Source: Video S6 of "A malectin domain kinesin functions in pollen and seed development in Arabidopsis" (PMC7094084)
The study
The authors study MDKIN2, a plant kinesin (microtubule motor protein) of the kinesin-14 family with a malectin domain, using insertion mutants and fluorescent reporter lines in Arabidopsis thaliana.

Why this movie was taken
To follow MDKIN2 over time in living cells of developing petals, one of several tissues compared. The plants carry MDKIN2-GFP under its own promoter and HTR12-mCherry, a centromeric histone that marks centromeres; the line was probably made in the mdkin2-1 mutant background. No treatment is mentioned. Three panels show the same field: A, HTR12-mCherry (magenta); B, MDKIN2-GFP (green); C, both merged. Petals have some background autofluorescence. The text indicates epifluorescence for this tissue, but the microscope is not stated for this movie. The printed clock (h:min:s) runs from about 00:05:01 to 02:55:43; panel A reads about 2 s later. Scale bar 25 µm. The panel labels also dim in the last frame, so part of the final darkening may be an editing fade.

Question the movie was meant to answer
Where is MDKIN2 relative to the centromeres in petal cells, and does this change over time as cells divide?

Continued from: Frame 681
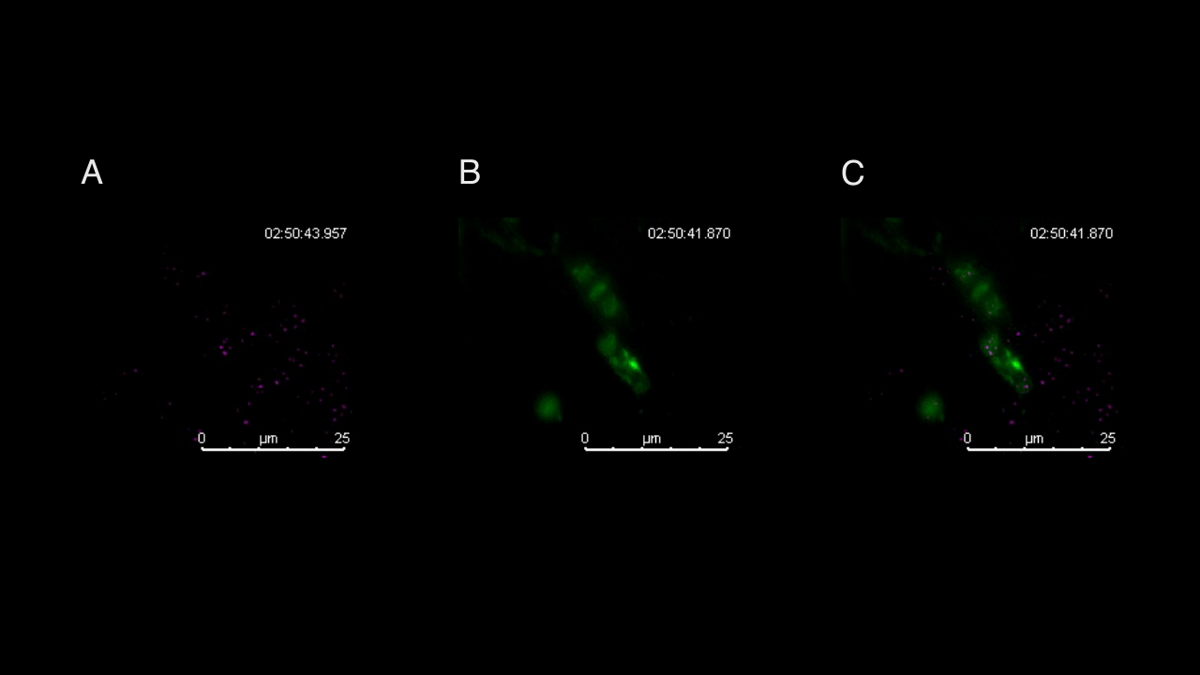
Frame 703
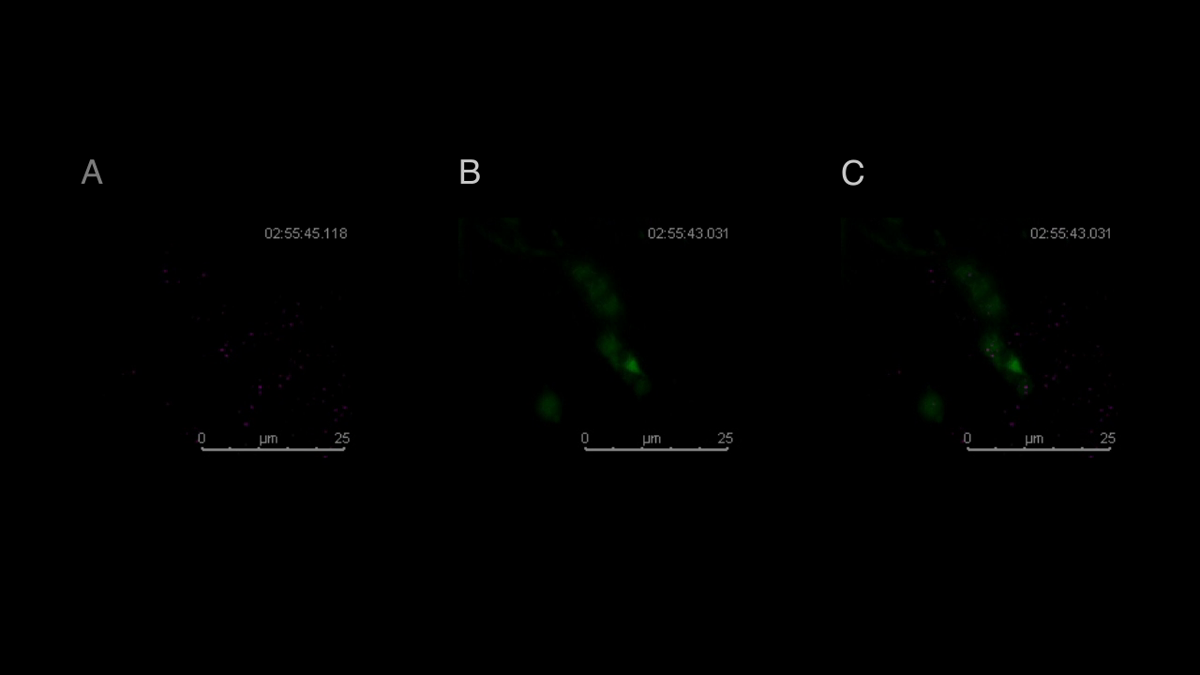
The younger dividing cell keeps dismantling its MDKIN2-bearing array, now reducing it to one main focus. By 173 minutes the streaks along the opposite flank have largely dissolved, and by 176 the remaining focus is a compact wedge between the daughter nuclei, probably the last phragmoplast remnant or motor caught in a cytoplasmic strand. Soft, rounded MDKIN2 surrounds the HTR12 dots of both daughters, as it did in the older cell, so the motor probably returns to the nuclear region after division.

In the older cell, the central bar blurs into a rounder patch and falls to about the brightness of the two nuclear patches, though dips still separate all three, consistent with its last structured MDKIN2 dispersing. The final darkening is an editing fade, so it does not measure protein loss.

Across the movie, two cells carry MDKIN2 from midzone to two lobes to dispersal, and one also shows the preceding metaphase and anaphase; at no stage does MDKIN2 visibly concentrate on the HTR12-marked centromeres. The lowest cell never divides.

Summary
Petal cells divide asynchronously, and MDKIN2-GFP is detectable in only a few of them, while HTR12 marks centromeres in nearly all nuclei. At 5 minutes, one cell is in metaphase, with MDKIN2 over and around its plate. A second, older cell is probably in telophase, with MDKIN2 between its separated centromere clusters. The metaphase cell waits at least 22 minutes, then separates its centromeres between about 27.5 and 35 minutes while MDKIN2 forms lengthwise streaks. By 42.5 minutes the motor is compact between the daughters. This body becomes two lobes, by about 43 minutes in the older cell and from about 65 in the younger, where it also widens from about 2.5 to 4 µm; this is probably a phragmoplast hollowing as the cell plate forms. The older cell dismantles its array from about 90 to 146 minutes; the younger follows from about 125 and keeps one focus at 176. MDKIN2 then becomes diffuse around the daughter nuclei. A third cell carries a band of MDKIN2 across its nucleus until about 43 minutes, then rounded, diffuse signal, and never divides. Two more nuclei lose theirs within about an hour. Bleaching lowers both signals.

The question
MDKIN2 overlaps the nuclear region in some undivided cells and the chromosomes at metaphase (5 minutes), but never visibly concentrates on centromeres. In anaphase (35 minutes) it links and flanks the separating HTR12 clusters; from 42.5 minutes through 103 minutes it lies between them. By 148 to 176 minutes it spreads along the cells and gathers diffusely around daughter nuclei. Its position therefore changes with division. The movie answers clearly for anaphase and cytokinesis, but only partly overall: entry into mitosis is not seen, one cell shows anaphase, and out-of-focus light and a clipped display at metaphase could hide a small centromeric pool. Spindle and phragmoplast are inferred here, because microtubules are unlabelled; a tubulin-labelled anaphase cell from the same study (Video S4) does place MDKIN2 between the two half-spindles.

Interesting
First, the lobed arrays last very long and widen slowly, about 0.04 µm per minute in the younger cell and hardly at all in the older. Wild-type Arabidopsis cells elsewhere complete cytokinesis in about 20 minutes, with the phragmoplast expanding at about 0.64 µm per minute [PMC11074315], and a seed-coat cell in this study (Video S5) goes from compact midzone signal to two nuclei in roughly an hour. These petal cells could be slow by nature, light could be damaging them (HTR12 signal falls by about 90%), or reporter function or genetic background could matter. The persistence is clear; its cause is not. Co-imaging a microtubule and a cell-plate marker at lower light doses, in wild type, mutant and rescued plants, would test this.

Second, MDKIN2 seems to return to daughter nuclei and then disappear. The two fading nuclei lie about 8 µm apart, match in brightness and dim in step, faster than bleaching explains, so they may be sisters from a recent division. The third cell instead keeps roughly 40% of its signal for nearly three hours and may be paused before mitosis; whether its early band was a preprophase band is open. I am moderately sure of the return, less sure of the sisters and unsure of the pause. Photoconvertible MDKIN2 would separate old from new protein, and a cell-cycle reporter would stage the cells.

Third, two nearby cells divide along roughly parallel axes, about half an hour or more apart. Shared tissue polarity or stress could orient them, but two cells are weak evidence. Mapping many division axes against petal growth would test it.

